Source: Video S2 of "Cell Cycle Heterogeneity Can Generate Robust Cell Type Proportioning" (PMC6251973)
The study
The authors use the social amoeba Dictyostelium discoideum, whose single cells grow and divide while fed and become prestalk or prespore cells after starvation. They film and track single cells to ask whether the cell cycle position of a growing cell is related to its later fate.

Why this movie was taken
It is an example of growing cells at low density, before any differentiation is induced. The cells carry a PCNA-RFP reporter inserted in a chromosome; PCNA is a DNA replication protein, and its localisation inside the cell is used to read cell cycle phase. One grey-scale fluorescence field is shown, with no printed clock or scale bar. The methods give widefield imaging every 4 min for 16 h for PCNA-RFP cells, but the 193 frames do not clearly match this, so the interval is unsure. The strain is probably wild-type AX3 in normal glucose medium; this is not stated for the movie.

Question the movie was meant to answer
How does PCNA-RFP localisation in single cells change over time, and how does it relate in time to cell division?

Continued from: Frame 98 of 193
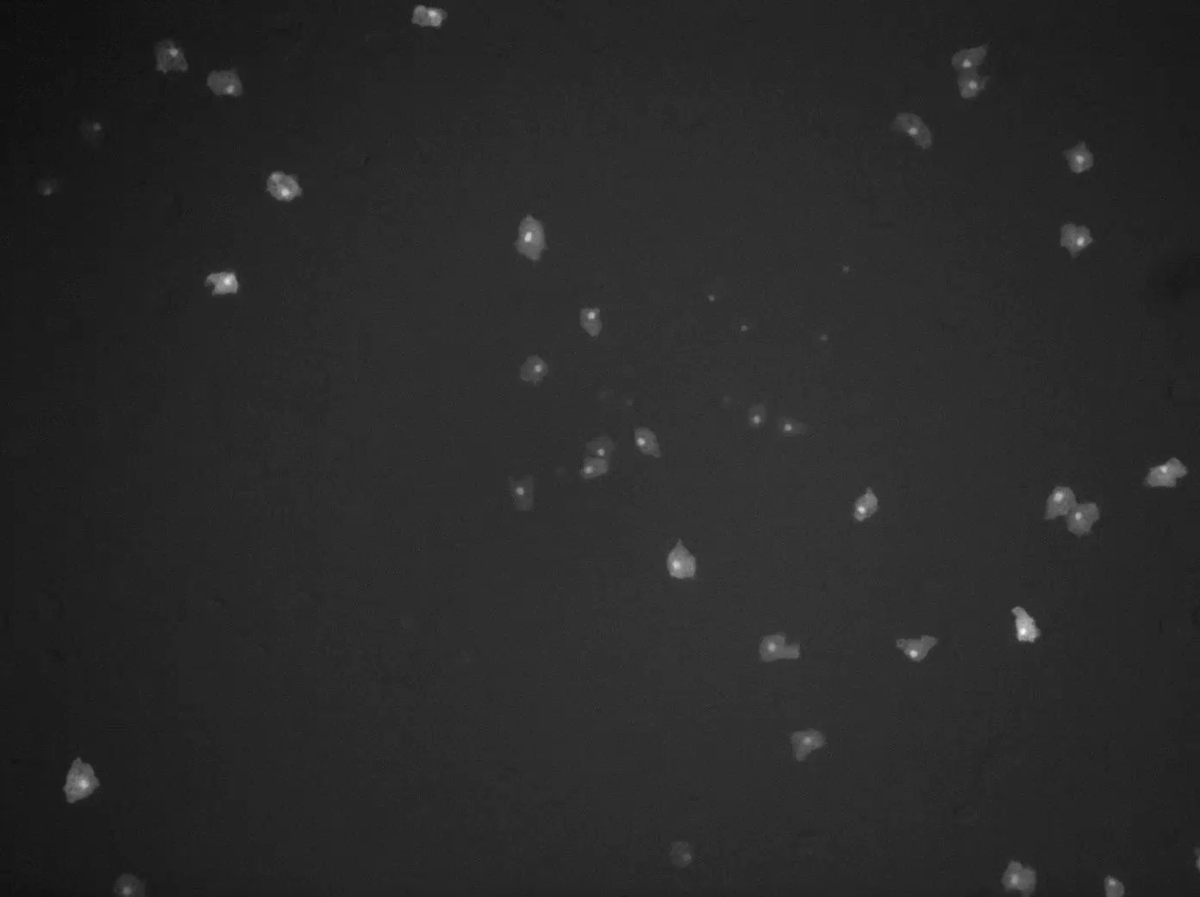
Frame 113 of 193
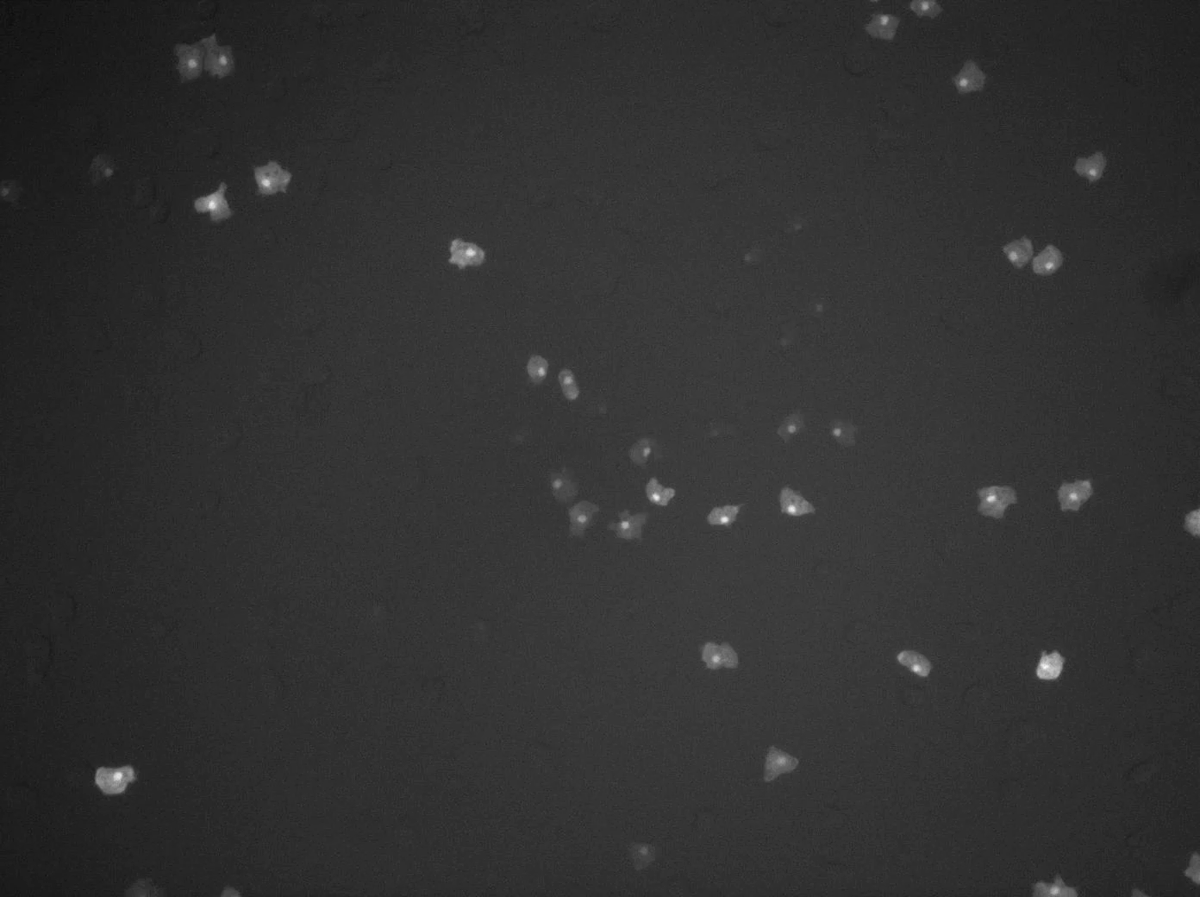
The amoebae are mostly in interphase, with one clear division in the central group. Its large, bright cell stays motile and spreads irregularly at frame 101, and it still has nuclear PCNA at 103. At 104 it is a smooth round cell with evenly spread PCNA, and by 105 two smaller rounded cells lie in its place, each with a compact, intense nucleus over dim cytoplasm. Nuclear escape, cytokinesis and reimport therefore fit within two intervals, as in the earlier mitoses.

The daughters soon regain irregular, pseudopod-bearing outlines. One touches a dimmer neighbour at 108 and then leaves it, and by 113 the sisters are a couple of body lengths apart. Their nuclei remain bright, as expected for entry into S phase, although no foci are resolved.

The pair touching at the right in frame 98 separates into single nucleated cells, supporting the contact interpretation. New contacts at the upper left and right form between cells already apart, so these paired nuclei are not divisions either.

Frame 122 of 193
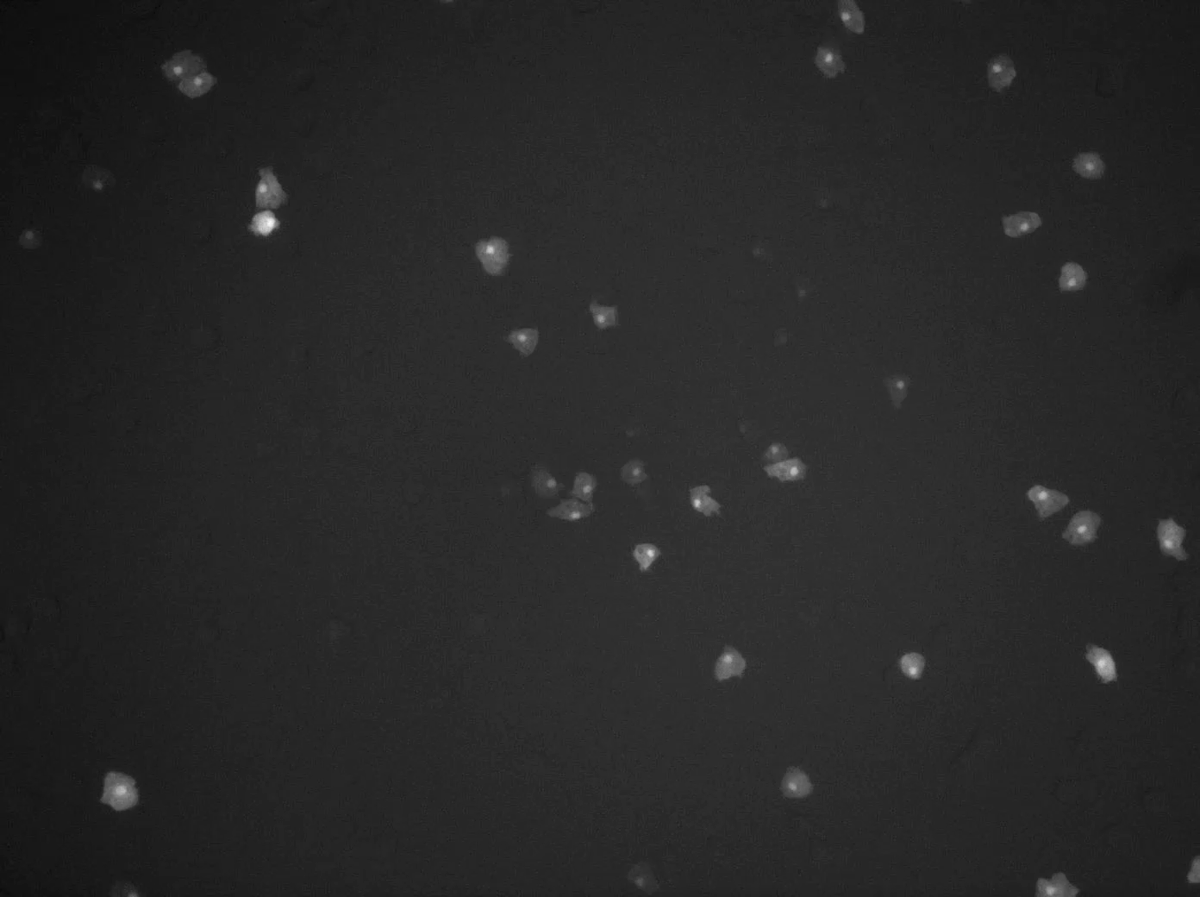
The amoebae remain in interphase throughout this interval: each traceable cell keeps nuclear PCNA and none splits. The central group, where the last division occurred, still holds the same number of nucleated cells, and its recent daughters crawl on with compact, bright nuclei. With mitosis so brief and the long G2 reported in other work, such gaps are expected even in an unsynchronised population.

Motility continues without stable grouping. The right-hand neighbours touch at frame 117, part by 119, meet again at 121 and separate by 122. A bright central cell stays against a dim one from about 116 onward, yet their reporter levels remain distinct, arguing against cytoplasmic mixing or fusion.

At the upper left, one bright amoeba becomes compact beside its neighbour by 122. This could be early mitotic rounding, but its persistent central signal means PCNA dispersal has not clearly begun. The large lower-left cell keeps a broad nucleus and may be in late G2, though size cannot establish this.

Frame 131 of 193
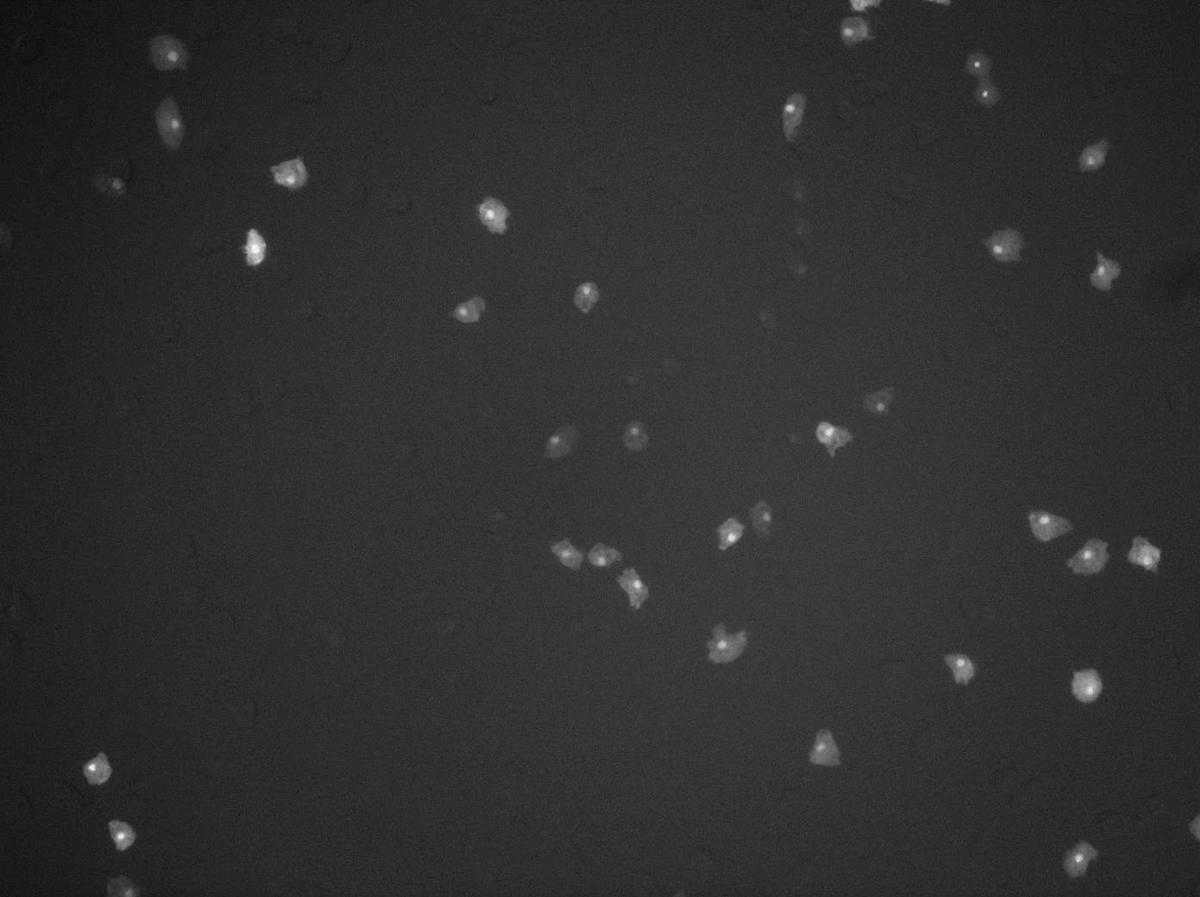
Two amoebae divide in full view while most others stay in interphase. The large lower-left cell, suspected of being in late G2, loses its broad nuclear signal within one interval: it is nucleated at frame 122, rounded with PCNA spread evenly at 123, and two smaller daughters with small, bright nuclei at 124. It is the second such large, broad-nucleus cell to divide, which supports late G2, though the pattern still cannot time mitosis precisely.

Near the top right, an amoeba with a nucleus at frame 129 is smooth and evenly labelled at 130 and two adjacent cells at 131, with tiny, intense nuclei over dim cytoplasm. A third division probably straddles the bottom edge at the right: a bright cell lacks a nucleus at 125 and 126, and at 127 one nucleated daughter is visible with a fragment of another at the border.

The compact upper-left amoeba was not entering mitosis: it keeps nuclear PCNA, changes shape repeatedly and remains single at 131. Rounding alone can thus be ordinary shape change; PCNA dispersal is the better mitotic sign. The bright and dim central cells part by 123, confirming contact without fusion.

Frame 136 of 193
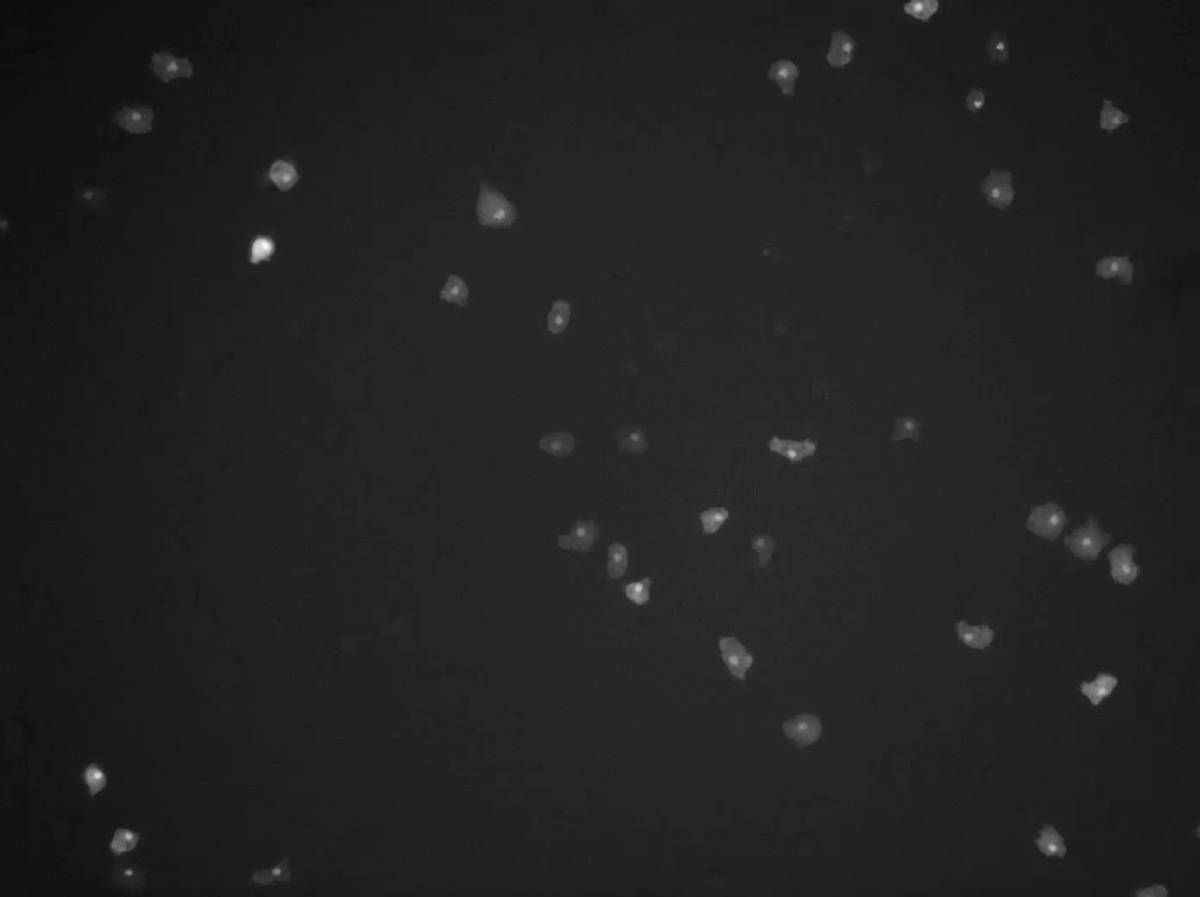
The amoebae stay in interphase here: no cell in full view shows the sequence of PCNA dispersal followed by two daughters. The newborn pair near the top right drifts from touching to a few body lengths apart, and each sister keeps a small, intense nucleus over dim cytoplasm. PCNA thus stays nuclear after reimport, as expected if they are in the early S phase known from other work, though no foci are resolved.

The right-hand trio crawls into a loose row, touching in changing combinations, while the bright and dim central cells meet at frame 132 and soon part. Each partner keeps its own nucleus, so these are passing contacts, not cytokinesis or stable aggregation.

The brightest upper-left amoeba is round and intense at 135 and still compact at 136, but its nucleus stays brighter than the cytoplasm throughout. It is therefore probably thicker because it has drawn in its pseudopods, rather than in mitosis. The bright cell to its right spreads out by 135 and is compact again at 136, yet keeps its nucleus.

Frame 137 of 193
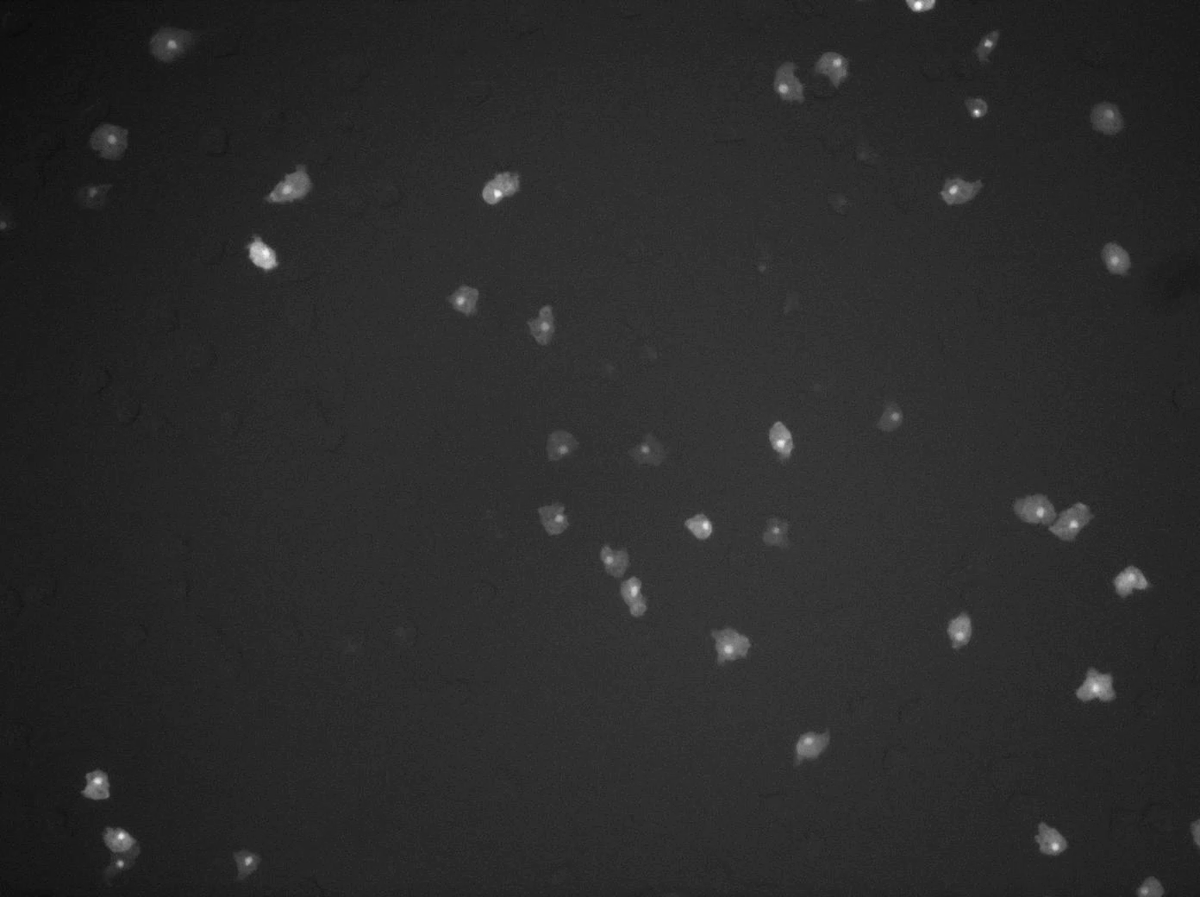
The amoebae stay in interphase across this single interval: no traceable cell shows clear PCNA dispersal, and none becomes two. Their shapes change far more than their PCNA pattern does. In the close-up, a bright cell stretched between two broad lobes draws itself into a compact oval, its single nucleus still bright, probably by retracting one pseudopod while actin and myosin reshape the cortex.

The right-hand row breaks as its third cell moves off, leaving two in contact, and a bright and a dim cell at the lower left now touch. Every partner keeps one nucleus, again arguing for passing contact. The newborn sisters near the top right keep small, intense nuclei, and one elongates.

The brightest upper-left cell, compact last time, now has an irregular outline, a visible nucleus and remains single, as expected of a shape change within interphase. By contrast, a cell near the right edge below the sisters rounds up with weak nuclear contrast; this could precede mitosis or simply reflect shape and focus.

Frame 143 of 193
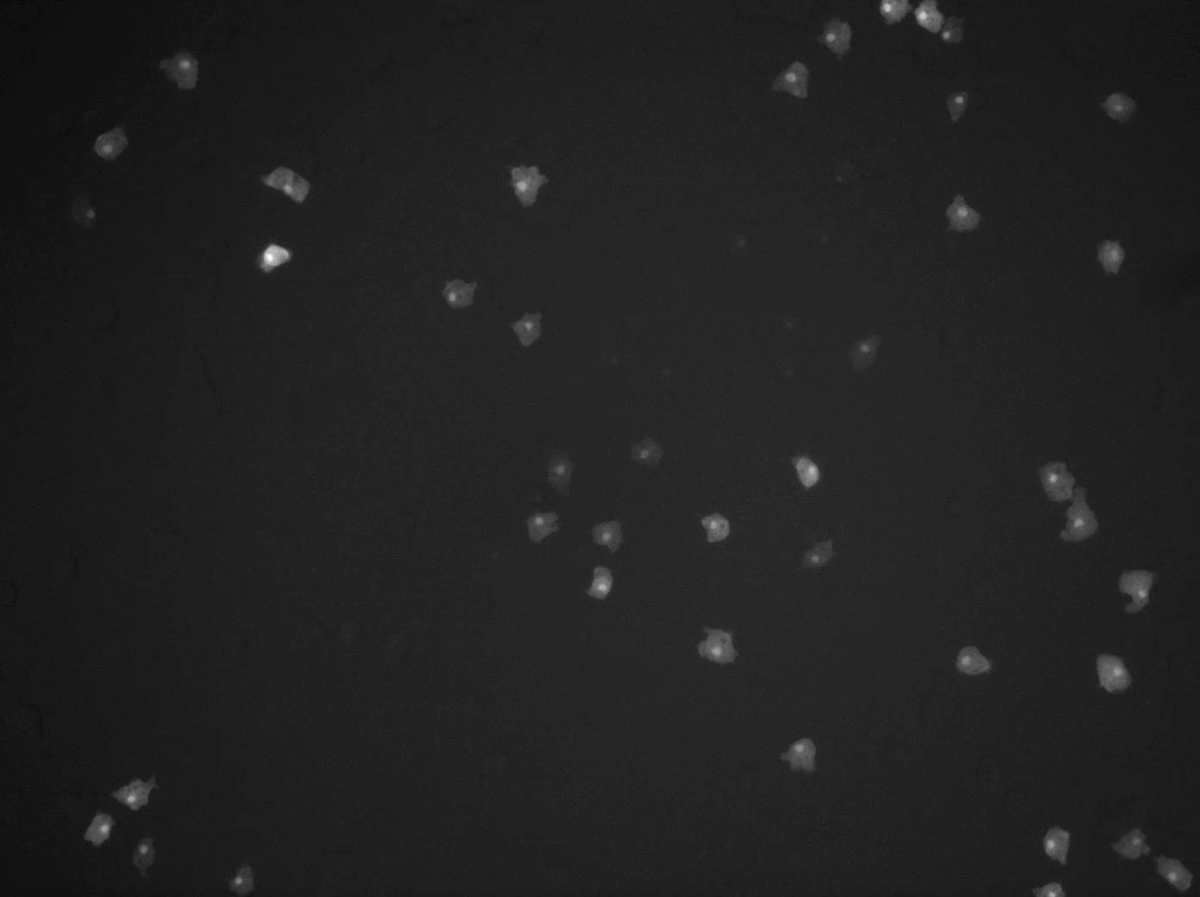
The amoebae stay in interphase through this interval. No traceable cell goes through PCNA dispersal and then splits, and the central group still holds ten nucleated cells. Extra cells along the top and lower-right borders seem to crawl in from outside, although a division beyond the edge cannot be excluded.

The cell near the right edge that rounded up with weak nuclear contrast stays single, regains an irregular outline and shows a faint nucleus, which weakens the idea that it was about to divide. The newborn sisters near the top right keep nuclear PCNA, but their cytoplasm is now easier to see. Renewed spreading or continued reporter synthesis could explain this, so it does not mark the end of S phase.

The right-hand pair parts and meets again, and two lower-left cells touch and then separate, all without exchanging or losing nuclei. One right-hand cell curls around a notch by frame 143, possibly a macropinocytic cup, though pseudopod bending would look similar. Background and cells dim together at 143, so this is not reporter loss.

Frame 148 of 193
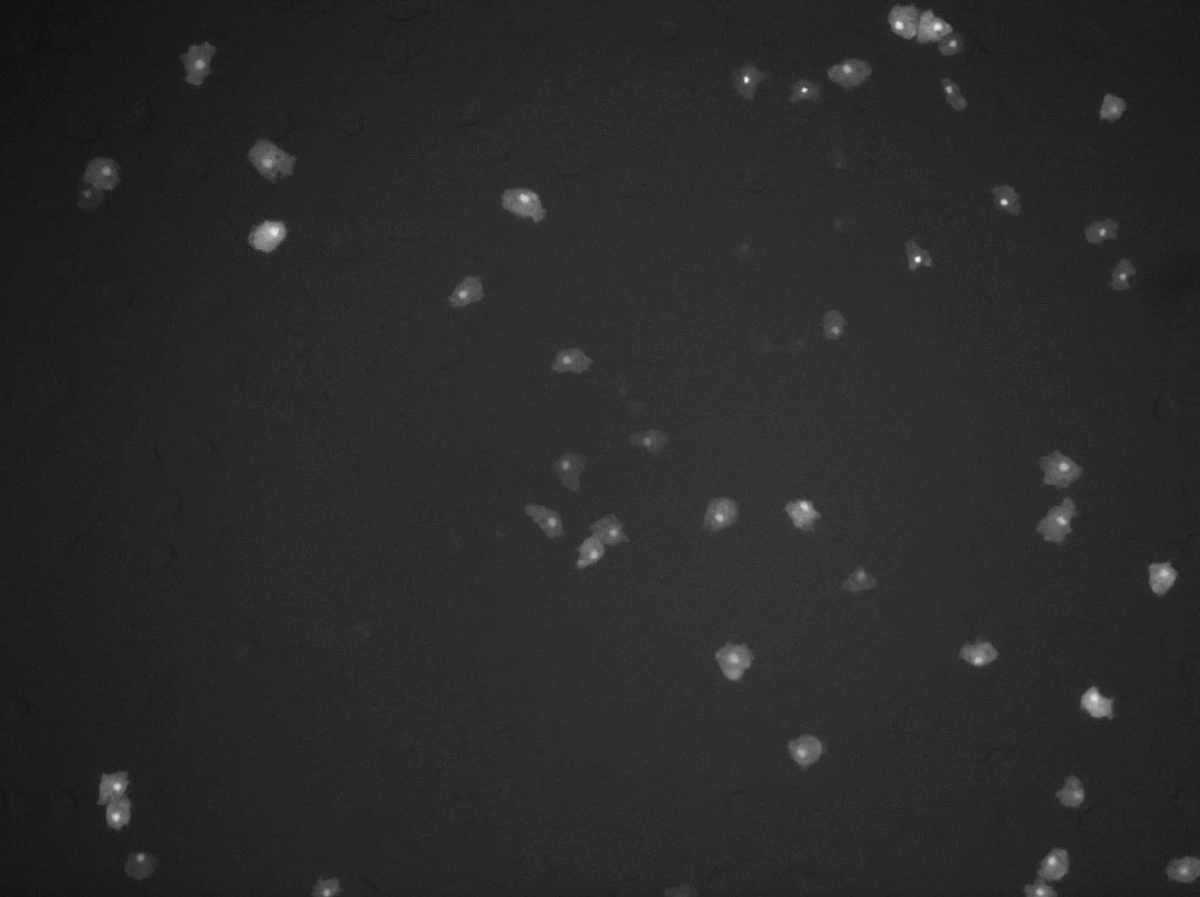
Mitosis resumes, with three amoebae near the upper right dividing within a few frames. Two disperse nuclear PCNA together at frame 144, rounding with even signal. The one nearer the edge is two nucleated daughters by 145, while its neighbour stays a smooth oval without a nucleus at 145 and splits by 146. The dispersed state can therefore span two consecutive views as well as one.

The third cell, nearer the top, best shows the order at mitotic exit: its signal is even at 146, at 147 it is elongated and pinched, with only faint nuclear spots, and by 148 two separate daughters have small, intense nuclei. PCNA reimport thus begins during cleavage and strengthens after it, probably as nuclear containment recovers late in mitosis. The first two could be sisters given their timing, but their ancestry is not traced.

Elsewhere, cells stay nucleated. The touching right-hand pair parts without division, and the brightest upper-left cell rounds again but remains single.

